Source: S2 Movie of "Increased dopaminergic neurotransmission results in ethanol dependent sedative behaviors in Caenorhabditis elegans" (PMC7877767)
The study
The authors place adult C. elegans on agar plates without food that have been spread with 400 mM ethanol, film them crawling, and test what dopamine receptors and connected neurons do in movement on ethanol. From such videos they score the number and the amplitude of body bends, separately for the anterior and posterior halves of the animal.

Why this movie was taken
It shows a mutant lacking dop-2, a D2-like dopamine receptor found on dopaminergic neurons and thought to act as an autoreceptor, after 120 min on ethanol. A companion movie shows wild type under the same conditions. Single panel, grey-scale transmitted-light view of a dark worm on the plate, with no fluorescent marker. The methods give 10 frames per second for 1 min; about half of the file's frames are repeats, so the exact time per frame is unsure. No clock or scale bar; head and tail are not labelled.

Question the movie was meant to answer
How does a dop-2 mutant move after two hours on ethanol, in its path, its speed and the bending along its body?

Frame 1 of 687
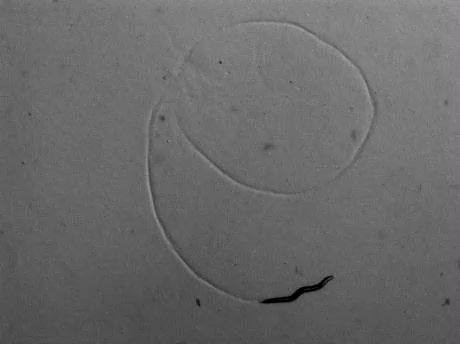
The system is an adult worm crawling on agar, driven by dorsal and ventral body-wall muscles. In C. elegans, cholinergic motor neurons contract one side while GABAergic neurons relax the other; B-type cholinergic neurons drive forward crawling and A-type backward. Stretch-sensitive coupling passes each bend along the body, and the bend pushes against the groove the worm presses into the agar. Dopamine from the CEP, ADE and PDE neurons tunes this circuit, partly through DOP-1 and DOP-3 receptors on motor neurons. DOP-2 is thought to sense released dopamine and restrain further release, so its loss may leave dopamine signalling too high. Ethanol depresses locomotion, and the movie asks how this mutant moves after two hours of it.

The animal holds an extended posture with shallow bends, clearer in the leading half, while the trailing part is nearly straight. The paler leading tip is probably the head and the sharply tapered end on the track the tail, which would mean forward crawling. The groove behind it loops in a wide arc with hardly any sinusoidal ripple, so the worm has already been travelling on a curved path, probably with low-amplitude bends and a persistent bias to one side. One still cannot show speed or wave propagation.

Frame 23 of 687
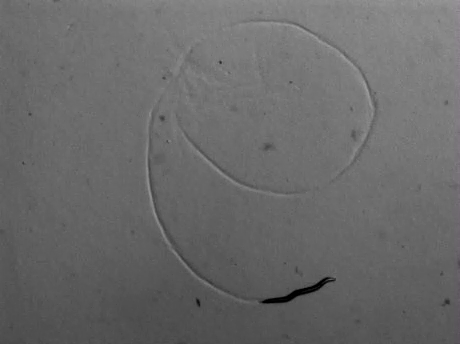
The mutant's motor circuit is still making bends, but they produce almost no forward travel here. The leading tip swings slowly to the opposite side, toward the outside of the curved path, starting a new bend just behind it. This supports calling that end the head, since forward undulation normally begins with alternating contraction of the head and neck muscles. Behind it, the midbody bend flattens and its crest shifts slightly tailward, the direction expected of a forward wave.

The tail stays at the end of its groove, and the head's small gain in reach fits a straightening body better than whole-body progress. The posterior third remains nearly straight, so the wave is probably weakening as it travels back, leaving little sideways push against the agar. Ethanol depressing motor-neuron or muscle output could cause this, perhaps compounded by excess dopamine, but without wild type alongside, the effect of losing DOP-2 cannot be separated.

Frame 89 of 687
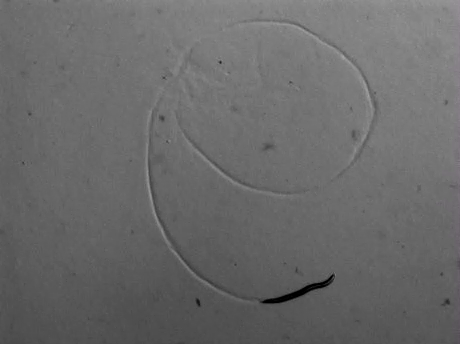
The mutant's head circuit completes a reversal of its swing, but needs two attempts, and the bend it made before fades on its way back. The head first turns slightly further toward the outside of the arc, then straightens and curls toward the inside. It eases back until nearly in line with the neck, and curls inward again at the end. The outward-started bend shifts from just behind the head into the anterior third, becoming shallower. The older midbody bend flattens into a broad, gentle curve, leaving the posterior two-thirds almost straight. This tailward movement supports a forward-directed wave.

The tail stays at the end of its groove and the worm gains about 1% of its length at most, so the wave yields almost no thrust. At the stated 10 pictures per second, with each picture shown three times, this head reversal took about two seconds, which is slow for crawling on agar.

Forward B-type motor neurons bend in response to curvature just ahead of them, so a weak anterior bend probably recruits the next segment poorly. Ethanol, high dopamine acting through inhibitory DOP-3, or both could lower that gain; this movie cannot tell which.

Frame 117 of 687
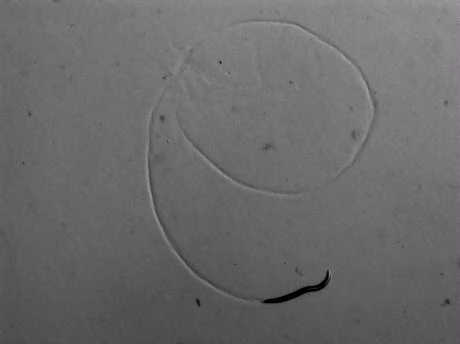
The mutant's head and neck muscles hold their contraction on the inner side of the arc, building the deepest bend so far. The head swings inward early, then slows until it points steeply across the body axis, while the sharp bend behind it becomes a rounder curve reaching further into the anterior body. Growth from neck toward tail fits a forward wave, and the opposite bend just behind it becomes more distinct.

The posterior half stays almost straight and the tail advances barely, if at all. The head's reach shortens because the front folds, not because the worm backs up.

Anterior muscles can therefore still contract strongly, so general muscle failure is less likely; the weak step is probably passing curvature to midbody motor neurons. Head motor neurons such as SMD and RMD probably sustain this bend. Its inward direction matches the path's curvature, so uneven head bending could be what steers the worm in loops, though one swing cannot establish a bias.

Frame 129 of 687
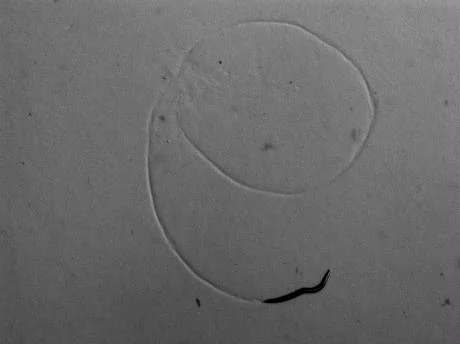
The mutant's head circuit ends its inward contraction and starts to swing back, while the bend it made passes to the segment behind. The nose unrolls gradually from its hook and now points obliquely outward. The deep inner-side bend stays strong but sits just behind the head, and the opposing bend next to it becomes sharper, its crest moving slightly tailward.

This is the expected sequence of a forward wave: head muscles probably relax on the inner side and contract on the outer side as neck and anterior body muscles take over the curvature. Unlike the previous outward-started bend, this one has not flattened as it moves back, so coupling across the anterior body works at least over this short distance. The posterior half still barely bends and the tail stays in place, so any failure to pass the wave on probably lies farther back. The reversal also shows that the inward head bend was one phase of an oscillation, not a fixed turn.

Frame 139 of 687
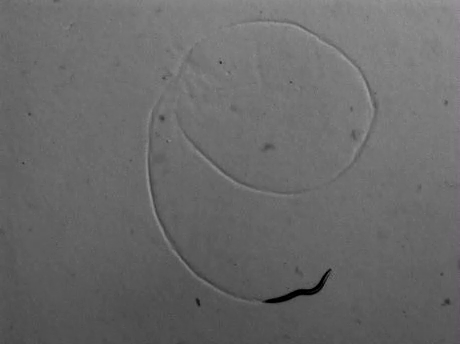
The mutant's head circuit carries on its outward swing while the deep inner-side bend travels further into the anterior body. The nose gradually points more outward and the neck begins, faintly, to curve the opposite way, so the next half-wave may be starting at the head. The inner-side bend shifts its crest tailward by about a twentieth of body length, from just under to about a third of the way back. The opposing bend behind it moves by the same amount, from just in front of midbody to just behind it.

The inner-side bend looks rounder, but its peak curvature is essentially unchanged, and the opposing bend is if anything slightly sharper. Two bends of opposite sign moving together without loss are what a forward wave should look like, so motor neurons and muscles across the front half are passing curvature on well at this moment.

The worm advances by less than 1% of its length, and most of the head's small gain in reach can come from the front unfolding. The nearly straight posterior half probably adds little thrust.

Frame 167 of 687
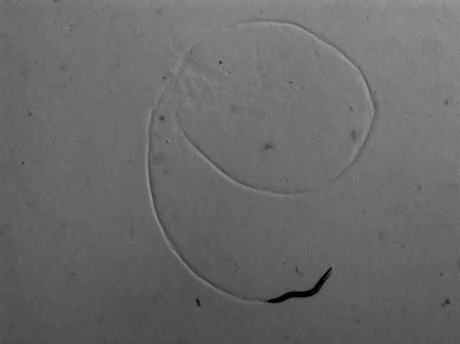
The mutant's wave now reaches past midbody, and the worm makes its clearest forward travel so far. The opposing bend behind the inner-side bend moves from about midbody to two-thirds of the way back without becoming shallower. It gives the posterior half a visible curve, so the earlier suggestion that the wave fails behind the anterior body was too strong. The tail draws forward by nearly 3% of body length, leaving fresh groove behind it. The nose and the middle of the body advance by about 2%, so most of this is true travel rather than shortening. The advance began as a slow creep during the preceding inward swing and is now easier to see.

The head's outward swing peaks early as a shallow hook at the nose, then straightens without becoming a deep bend. The inner-side bend broadens and shifts back only slightly. This second outward swing is weaker than the deep inward one, which supports uneven dorsal and ventral head drive as a possible cause of the looping path. Posterior motor neurons and muscles can evidently respond, so ethanol, with or without altered dopamine signalling, probably slows propagation rather than blocking it.

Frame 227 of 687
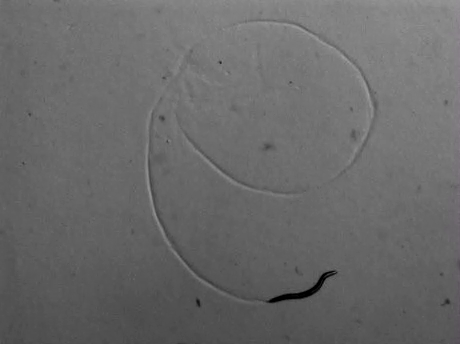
The mutant's head circuit renews its outward swing and finally builds a distinct outward bend in the neck, so the previous note judged this half-cycle too early, and the evidence for uneven head drive is weaker than I suggested. The swing proceeds in fits: the nose hooks slightly outward, straightens again, then turns sharply late in the interval, with the curve settling into the neck. Small nose movements are probably superimposed on the slow neck rhythm, as in normal foraging, where RMD and related head motor neurons act faster than the crawling rhythm.

The inner-side bend broadens and loses about a third of its peak curvature, but its crest almost stops a little ahead of midbody. The opposing bend keeps moving, holds its curvature to about three-quarters of the way back, then relaxes rather abruptly near the tail. The two halves of the wave are thus briefly out of step, as if anterior body segments wait for the head to begin a new half-cycle.

The worm gains under 2% of its length, so thrust stays slight. Head and neck muscles can bend well both ways, and the rear can carry a clear bend, so slow propagation limits this animal at least as much as weak posterior recruitment. DOP-2's contribution remains unresolved.

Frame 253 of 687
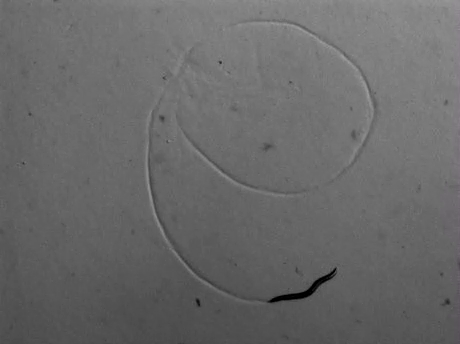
The mutant's head circuit ends its outward phase and begins a new inward swing, which completes roughly one full head cycle. The nose unrolls steadily from its outward turn until head and neck are nearly straight, then tips inward late in the interval. The outward neck bend shifts back into the anterior third and becomes shallower. The inner-side bend moves again, to about midbody, and keeps a clear corner, so it does recruit midbody motor neurons and muscles. The opposing bend ahead of the tail has largely flattened.

The last lasting inward swing began about 160 frames ago. Each picture is shown three times, so at the stated 10 pictures per second this cycle took about five seconds. Worms crawling off food usually complete a cycle in roughly two or three seconds, so this rhythm is about half as fast, not many times slower. The worm creeps forward by only about 1.5% of its length, and the nose gains little reach. Ethanol has therefore probably slowed the rhythm itself as well as weakened bending; whether losing DOP-2 adds to this cannot be judged here.

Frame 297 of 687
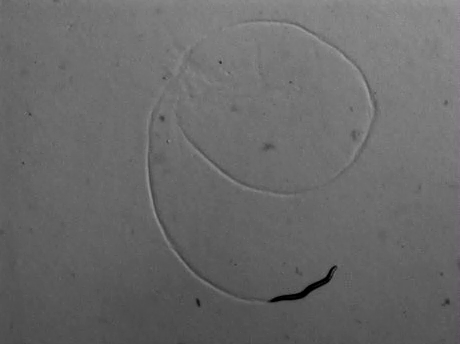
The mutant's head circuit completes its inward swing and launches a new inner-side bend while older bends drift slowly tailward. The nose tips inward early, points most steeply inward about halfway through, then eases slightly outward while the neck stays bent. Head muscles are therefore probably starting to relax as neck muscles take over the curvature, the same handover as in the last cycle.

This inward bend turns the neck through a smaller angle than the earlier deep one, so inward swings vary in strength. That further weakens a fixed head bias as the cause of the looping path. Behind it, the outward bend shifts back to just ahead of midbody as a gentle curve. The older inner-side bend moves about a tenth of body length, to just behind midbody, without losing curvature.

The tail advances almost imperceptibly and the nose gains very little reach, so even with several bends along the body at once, thrust is minimal. The rhythm persists on ethanol and midbody muscles hold their bend, so the limit here is probably the shallow, slow wave slipping against the agar rather than a wave that dies out.

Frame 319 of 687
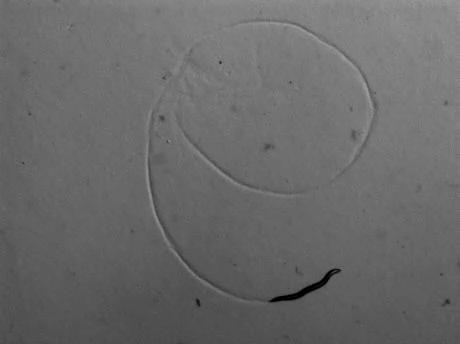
The mutant's head circuit ends its inward phase and swings outward, starting the next half-wave at the nose while the previous bend moves into the anterior body. The nose tips outward early, is clearly hooked by mid-interval and then turns only a little further, so head muscles have probably relaxed on the inner side and contracted on the outer. Behind it, the new inner-side bend shifts slightly tailward and opens.

The last outward swing began about 175 frames ago, roughly matching the earlier 150-frame estimate, so ethanol leaves the head oscillating slowly but repeatedly. Its inward phases, each about 50 frames, have been shorter than the one full outward phase.

The older midbody bend flattens as it drifts tailward, and the outward bend ahead of it becomes shallower too, leaving the rear half nearly straight. The tail stays put, and the nose's small gain mostly reflects its turn. The anterior rhythm still yields almost no thrust, again fitting weak recruitment of posterior muscles.

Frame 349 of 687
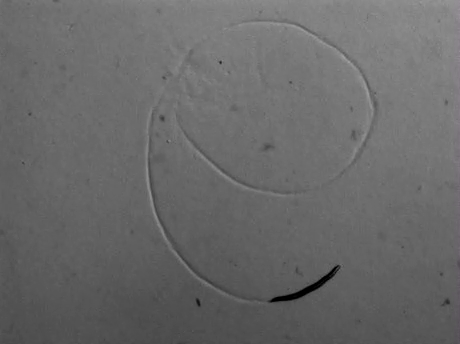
The mutant's head circuit abandons its outward swing before the neck takes it up, and the body relaxes into a single shallow arc. The nose unrolls early in the interval and then points along the body, slightly inward. The bends behind it flatten more gradually until little is left of the alternating dorsal and ventral pattern. My previous note called that hook the start of the next half-wave, but so far it has produced no lasting neck bend. An earlier outward swing also stalled before resuming, so this may be a pause, and the cycle is less regular than my two period estimates suggested.

The remaining arc curves inward, like the groove. A weak sustained tone in the inner-side muscles, or passive settling as drive to both sides falls, could explain it. This partly revives a bias to one side, expressed along the whole body rather than only in head swings. The tail stays in place and the nose gains no reach, as expected with almost no bends to push against the agar.

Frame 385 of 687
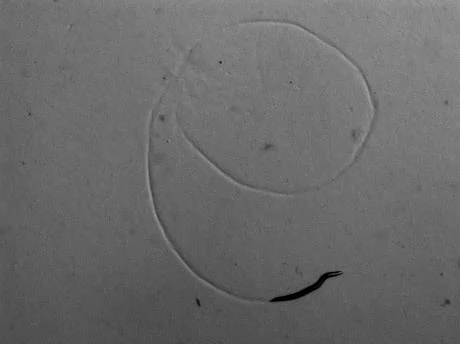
The mutant's head circuit resumes the stalled outward swing, and this time the neck takes it up, so the preceding flattening was a pause rather than a stop. The nose hooks outward early and turns steadily. The curve then settles into the neck as a distinct bend, and late in the interval the nose tip eases slightly inward. Just behind, the shallow inward arc sharpens into a clear opposing bend, so the alternating pattern returns in the anterior third.

The previous distinct outward neck bend came about 160 frames ago, close to my earlier period estimates. Neck timing is therefore steadier than the nose movements suggested, and I was too quick to call the cycle irregular.

Both recent outward neck bends needed a second attempt, perhaps reflecting weaker drive to outer-side head and neck muscles, although superimposed nose flicks could look the same. The posterior half hardly changes and the tail stays put, so this renewed anterior bending still yields no measurable thrust.

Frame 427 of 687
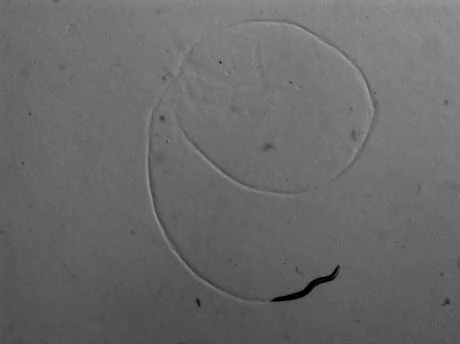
The mutant's head circuit makes an inward swing while the outward neck bend and the inner-side bend behind it travel back together, so three alternating bends now occupy the front and middle of the body. The nose tips inward slowly at first, then turns more steeply, and the new curve begins to form in the neck. The outward bend moves into the anterior third, while the inner-side bend reaches just behind midbody and stays distinct, so motor neurons there are again being recruited.

This inward swing began about 150 frames, or five seconds, after the last, supporting a slow but fairly steady rhythm. It needed no second attempt, unlike the two recent outward swings. The first inward swing of the movie did need one, however, so interrupted swings are not confined to one side, and a dorsal-ventral difference in head drive remains only a possibility.

The tail draws forward by about 2% of body length, and the middle of the body advances by as much while body length stays constant, so this is a little true travel. The nose gains no reach only because the front turns inward. The nearly straight posterior third still contributes little thrust.

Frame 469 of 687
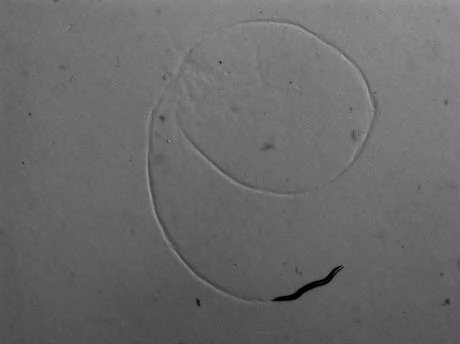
The mutant's head circuit ends its inward swing and turns outward, while the midbody inner-side bend travels toward the posterior third. The nose tips outward progressively and ends slightly hooked, so head muscles have probably relaxed on the inner side as the inward bend passes into the anterior body. The outward bend behind it drifts to midbody and flattens. The inner-side bend keeps a visible corner as it approaches the tail and is no shallower than before, so posterior motor neurons and muscles do respond this time, and the wave reaches further than I last described.

This outward swing starts about 140 frames after the previous one first began, nearly five seconds, again supporting a slow, fairly regular rhythm. Whether it will stall like the last two is not yet clear.

The tail and the middle of the body creep forward by nearly 2% of body length, while the rear bend travels back by about 14%. Weak posterior recruitment is therefore not the whole story: most of this wave slips, probably because slow, shallow bends grip the agar poorly.

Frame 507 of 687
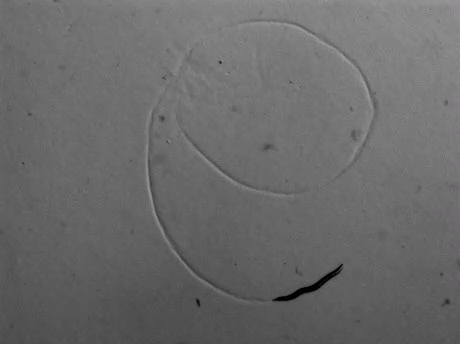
The mutant's head circuit abandons its outward swing again, answering the question left open in the previous note. The nose hooks outward early, unrolls soon after, then points along the body and slightly inward, before the neck has taken up any outward bend. This is the third outward swing in a row to falter at this stage, so the stall looks like a repeating part of the slow rhythm rather than a chance pause. Outer-side head muscles may get enough drive to flick the nose but not to hold a turn. Alternatively, the flick may be a faster RMD-driven foraging movement that precedes the true neck swing.

The inner-side bend passes tailward through the anterior body and opens, leaving the front third nearly straight. The bend near the tail also flattens. The existing wave therefore keeps moving and fading while the head adds no new curvature. The tail hardly advances, so thrust remains negligible.

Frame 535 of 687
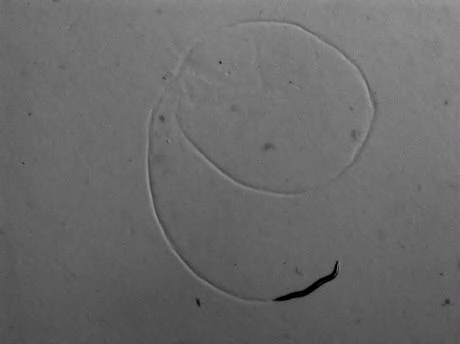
The mutant's head circuit moves straight into an inward swing without retrying the stalled outward turn. The nose tips inward gradually, then more steeply late in the interval, until the neck holds a clear inner-side bend. Inner-side head and neck muscles are therefore probably contracting. Only a shallow outward curve separates this bend from the older one behind it, so the outward phase reached the body weakly. The two earlier stalls ended in a strong outward neck bend, so my idea that the flick precedes a true outward swing does not always hold.

This inward swing starts about 120 frames after the last, a little early, as expected if the outward phase was cut short. Inward turns again look more dependable, which could contribute to the looping path.

The inner-side bend shifts tailward to about midbody and keeps a corner, while the bend near the tail flattens. The tail barely moves, and the nose loses reach because the front folds, so thrust stays negligible.

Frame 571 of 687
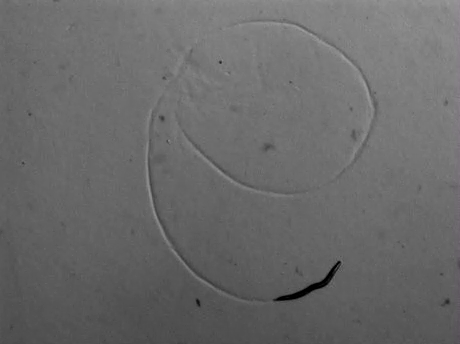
The mutant's head circuit ends its inward swing early and turns outward, passing the inner-side bend from the neck into the anterior third. The nose begins to tip outward almost at once, holds a shallow outward hook through mid-interval, then lines up with a nearly straight neck. Head muscles on the inner side have therefore probably relaxed, but the outer side has not yet produced a neck bend; whether this is another stall is still open.

The inner-side bend keeps a clear corner as it travels, and the outward bend behind it shifts toward midbody. The older inner-side bend spreads into a gentle curve in the posterior half, so the wave again loses sharpness toward the tail.

This outward swing comes roughly 70–115 frames after the last, sooner than the earlier 140–175, so the rhythm is less steady than I suggested. The tail barely advances and the nose's small gain fits unfolding, so thrust remains minimal.

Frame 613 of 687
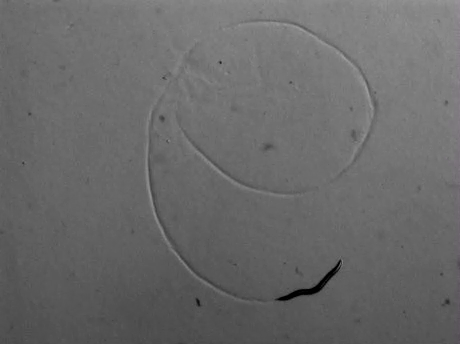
The mutant's head circuit retries its outward swing but again cannot make it last, while the existing wave strengthens in the rear half. The nose lies in line with the neck at first, hooks outward by mid-interval, then straightens and tips slightly inward at the end. The neck never takes up the outward bend, so this was another stall, and the second outward phase in a row to leave no strong neck bend. Outer-side drive may be weakening, though two cycles cannot show a trend.

The inner-side bend moves back to about midbody and stays clear, leaving the front third nearly straight. The outward bend behind it becomes more distinct as it moves from midbody to the posterior third. That bend descends from the earlier outward head swing that I called abandoned, so a stall at the nose does not always lose the half-wave. Body motor neurons, probably through their own curvature feedback and muscle drive, can build a faint bend back up as they pass it on.

The tail, nose and middle of the body all creep forward by about 1–2.5% of body length, which fits slight true thrust better than shortening. Travel remains tiny, probably because these slow bends mostly slip.

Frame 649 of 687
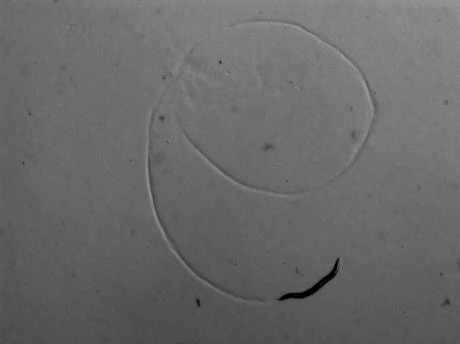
The mutant's head circuit follows the stalled outward swing with another inward swing, and this one takes hold. The nose tips inward gradually from the start, and by the second half of the interval the neck carries a clear inner-side bend. Almost no outward curve separates it from the older inner-side bend, so two bends of the same sign now lie along the body with a nearly straight stretch between them. A missed outward phase therefore leaves a net inward curvature, a plausible way for unequal head drive to produce the looping path.

The inner-side bend broadens as it moves behind midbody, while the outward bend keeps a visible corner as it nears the tail. Posterior motor neurons and muscles are thus still passing the wave on. The tail draws forward by a few percent of body length, but the nose gains no reach because the front turns inward, so true thrust is small at best. Whether losing DOP-2 contributes cannot be judged without wild type.

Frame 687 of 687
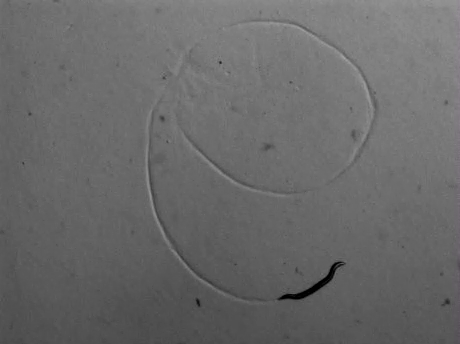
The mutant's head circuit ends its inward swing and makes a decisive outward turn. The nose tips outward progressively, then curls sharply until it lies almost across the neck. Outer-side head muscles are therefore probably contracting strongly, which weakens my suggestion that their drive was declining. Because the movie ends here, it cannot show whether the neck will hold this bend.

The inner-side neck bend remains distinct just behind the head, while the older inner-side bend shifts further tailward into the posterior third. The intervening body is still nearly straight. The tail stays in place and the nose's small gain fits its turn, so thrust is negligible.

Across the movie, this animal keeps a slow, uneven head rhythm and passes bends tailward, but travels very little along its looping path. Ethanol probably slows the rhythm and leaves the bends too slow or shallow to grip the agar; DOP-2's part needs the wild-type comparison.

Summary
An adult dop-2 mutant on ethanol moves by head and neck muscle bends that motor neurons pass tailward along the body-wall muscles; the bends must grip the agar to give thrust. Each picture is shown three times, so the file holds 229 distinct pictures, about 23 s at the stated 10 per second. The head alternates slowly, with lasting inward swings beginning near frames 87, 250, 400, 505 and 610 (about 3, 8, 13, 17 and 20 s), one cycle per 3.5–5.5 s. A deep inner-side bend forms by frame 117 (4 s), keeps its curvature to 167, pauses ahead of midbody until about 227, then passes it. Outward swings often falter, near frames 349, 507 and 613 (12, 17 and 20 s), but a strong one ends the movie. Bends travel tailward throughout, at about 0.11 body lengths per second. My notes often called travel negligible; added up, the worm advances about a fifth of a body length, so there is real but very slow thrust.

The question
This animal crawls forward at about 0.01 body lengths per second (compare frames 1, 319 and 687), with no sustained backing seen. Its groove loops with little ripple, so the path probably curved for a long time, if this worm made it all. The body also keeps a slight average bend toward the inside of that loop. Bending is shallow everywhere and weaker behind. In the companion wild-type movie, counted the same way, one cycle takes about 2.2 s, bends travel at about 0.25–0.3 and the worm at about 0.16 body lengths per second. The mutant therefore cycles about half as fast but travels some 17 times more slowly. Its curvature is about half of wild type in front and about two-fifths behind, so bending is reduced along the whole body, slightly more at the rear. These are single animals without an ethanol-free control. Another dop-2 movie on ethanol (mock-ablated) travels about one body length in 23 s, so severity varies. One with PDE ablated travels about 3.3 in 20 s, which fits PDE dopamine as part of the cause. PDE is a major input to DVA, which releases the bend-deepening peptide NLP-12 [PMC4148232].

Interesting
1. Bends slip. An inner-side bend moves back by a third of the body over frames 117–253 while the worm gains about 7%. Overall the mutant moves at under a tenth of its wave speed, wild type at about half. Shallow bends with poor grip, or too little force, could explain this; slip is fairly certain, its cause is not. Test: compare wave speed with travel in both genotypes on softer and firmer agar, with and without ethanol.

2. Looping may come from uneven head drive or a body-wide tone. Outward swings stall more often than inward ones, though the first inward swing (frames 55–89) also needed two attempts. Losing SMDD or SMDV neurons makes worms circle [PMC6010301]. Confidence is low. Test: identify dorsal and ventral sides, track many animals, and image calcium in SMD neurons and body muscle.

3. Bends can regrow. The faint outward bend left by the swing that stalled before frame 507 becomes one of the clearest rear bends by 613–687. Body motor neurons may therefore amplify weak input, and the head may be the weaker link. This is a guess from one wave. Test: image B-type motor neurons while holding the head still.

